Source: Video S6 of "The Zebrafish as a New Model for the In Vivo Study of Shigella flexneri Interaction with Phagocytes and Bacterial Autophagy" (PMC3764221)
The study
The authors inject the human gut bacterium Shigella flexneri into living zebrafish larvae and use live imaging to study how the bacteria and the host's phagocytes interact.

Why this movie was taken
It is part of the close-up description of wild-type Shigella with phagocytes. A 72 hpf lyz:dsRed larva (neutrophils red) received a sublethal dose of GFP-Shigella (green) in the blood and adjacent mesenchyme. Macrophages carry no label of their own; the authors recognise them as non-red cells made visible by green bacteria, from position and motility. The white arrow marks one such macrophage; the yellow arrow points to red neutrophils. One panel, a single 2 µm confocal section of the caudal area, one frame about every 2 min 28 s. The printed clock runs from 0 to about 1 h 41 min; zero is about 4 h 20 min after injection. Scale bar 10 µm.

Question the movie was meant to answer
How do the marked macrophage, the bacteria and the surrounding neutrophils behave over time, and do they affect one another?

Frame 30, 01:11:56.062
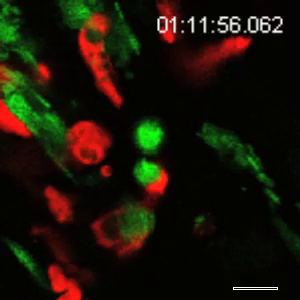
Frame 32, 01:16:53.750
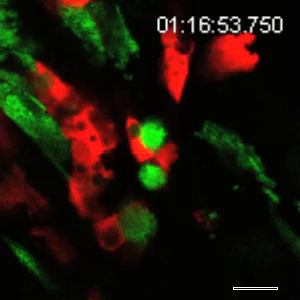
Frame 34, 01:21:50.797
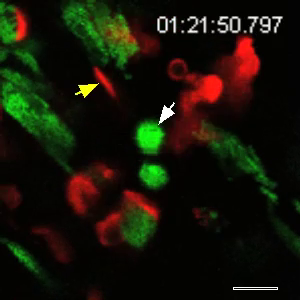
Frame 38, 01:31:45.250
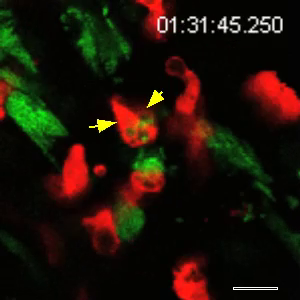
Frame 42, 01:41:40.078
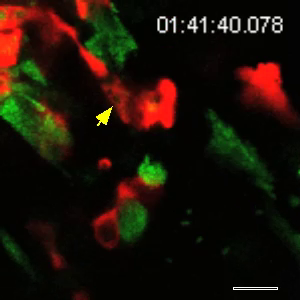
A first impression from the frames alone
A macrophage that neutrophils touched and left for 80 min is cleared within minutes of its breakdown. Seen: neutrophils press on the compact GFP-filled macrophage and release it repeatedly, including a moulded contact at frames 31-33. At frame 34 it is still round and bright with no dsRed rim. By frame 36 its outline is gone, diffuse GFP remains below, and dsRed cytoplasm with several small GFP vacuoles occupies its place. By frames 38-40 the GFP sits in small vacuoles in neutrophils. Inference: loss of integrity, rather than bacterial load or contact, switches neutrophils from probing to piecemeal uptake. Exposed phosphatidylserine, released bacteria or danger signals could be the switch. Whether neutrophils caused the breakdown is not resolved, because the last long contact ended only one or two frames earlier.

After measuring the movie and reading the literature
Neutrophils swallow an infected macrophage once it bursts
Neutrophils touched a bacteria-filled macrophage many times without visibly eating it, then swallowed it within about five minutes of its falling apart; one muscle fibre in a second film did the same, but another there was unclear.

What cannot be shown comes first. Whether loss of integrity is the cue for uptake needs a membrane or death marker, z-stacks, and lysis or neutrophil-depletion experiments. None exists here, so the mechanism is untested.

The observation itself is real, for one macrophage. In Video S6 dsRed neutrophils cover at least a quarter of its perimeter in 20 of the first 33 frames, mostly early (15 of frames 1-19). Its green content doubles meanwhile, and the average frame-to-frame change is the same after contact as without it (+1.5k and +1.6k). One contact was followed by a 25k drop while the field was settling after a shift, so small bites cannot be excluded. At frame 34 the cell is round and untouched in this plane. At frame 35, not on the first reader's sheet, its area is unchanged but its green is down 30%, its outline is open and one neutrophil tip touches it. At frame 36 red covers 92% of its edge, and by frames 38-40 the green lies in vacuoles in neutrophils. That is 2.5-5 min. A neighbouring cell touched as heavily stays compact, which rules out focus or drift.

Video S7 gives mixed support. The main fibre was overlapped by neutrophils (up to 0.56 of its region), recovered its full outline, had no red signal in any of 22 consecutive frames (52 min), then lost its shape and was overrun within about 12 min. A second cell, at the image edge, broke up with no neutrophil visible on it, and its uptake was not seen. Together these argue that breakdown need not follow immediate contact. But a third, the upper-right fibre, was covered by neutrophils while still elongated; this may be overlap in the projection or uptake of an unbroken cell. In S5, remains of a burst macrophage stay visible for about 15 min.

So breakdown before engulfment holds in 2 of 2 cells whose order is readable, and a third is unclear. Released bacteria as ordinary prey, fragment size, bacterial load and, in S6, damage by neutrophils remain open.

The order of death and rapid engulfment is the authors' own headline: the S6 legend states it and Fig. 3D shows frames 35 and 37. PMC5507465 reports the same sequence in the hindbrain. What I did not find in the passages read is the history of contacts without uptake, a small addition resting on one macrophage and one fibre.

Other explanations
1. Neutrophils eat released bacteria and fragments as ordinary prey, with no recognition of lost integrity. Fits every pixel; cannot be separated from corpse recognition (about 40%).
2. Neutrophils burst the macrophage. For: contact at frames 31-33, one tip at 35, and a single plane that could hide others at 34. Against: earlier contacts as large (0.58-0.67) did nothing; the S7 main and lower-left cells broke without current contact. About 20% for S6.
3. Bacterial load is the cue: load and breakdown are confounded. For: most contacts (15 of 20) came when the cell was dimmer, so a fully loaded intact cell was tested little (5 of 14 frames, 20-33). Against: those 5 contacts gave no engulfment. About 20%.
4. Size: a distended cell cannot be swallowed, fragments can. Not excluded.
5. Focus or drift: field shifts at frames 22-24, but at 34-36 the lower cell stays (485, 491, 498 px). About 3%.

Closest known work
Nearest: PMC3764221 (opened), the source: same cell, same order. Left as new: only the measured history of contacts without visible uptake before breakdown.
PMC5507465 (opened): Shigella in zebrafish hindbrain; an infected macrophage 'rounds up, dies, and is rapidly engulfed by neutrophils'. Same sequence, other site; prior contacts not mentioned in passages read.
PMC5894947 (opened): review restating the scavenger role.
PMC10084608 (opened): review; bacteria surviving pyroptosis are removed by neutrophils, citing Miao 2010 and Jorgensen 2016. Same principle, no contact history in passages read.
PMC5091842 (opened): M. abscessus; no contact-versus-rupture comparison in passages read.
Not available, so untested leads: Jorgensen 2016, Miao 2010, Yang 2012 (M. marinum).

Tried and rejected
Ring measure of a check gave NaN; redone in a check. Third S6 green cell: masks unstable under red overlap, unused. A check component tracking in S7 merges neighbours; replaced by a fixed region (sampled; a check, every frame). The earlier statement that the S7 fibre had no contact for 'at least about an hour' is narrowed to 52 min strictly zero. Possible S7 fibre swelling before breakdown not pursued. A round dsRed+ body in S6 vanishes between frames 29 and 30, leaving faint red-green debris to frame 36, uncollected: against universal fast clearance, but death and focus loss cannot be told apart. Another dim S7 fibre (outlined at frame 160) is overrun by neutrophils by 163; too dim to order, not scored.

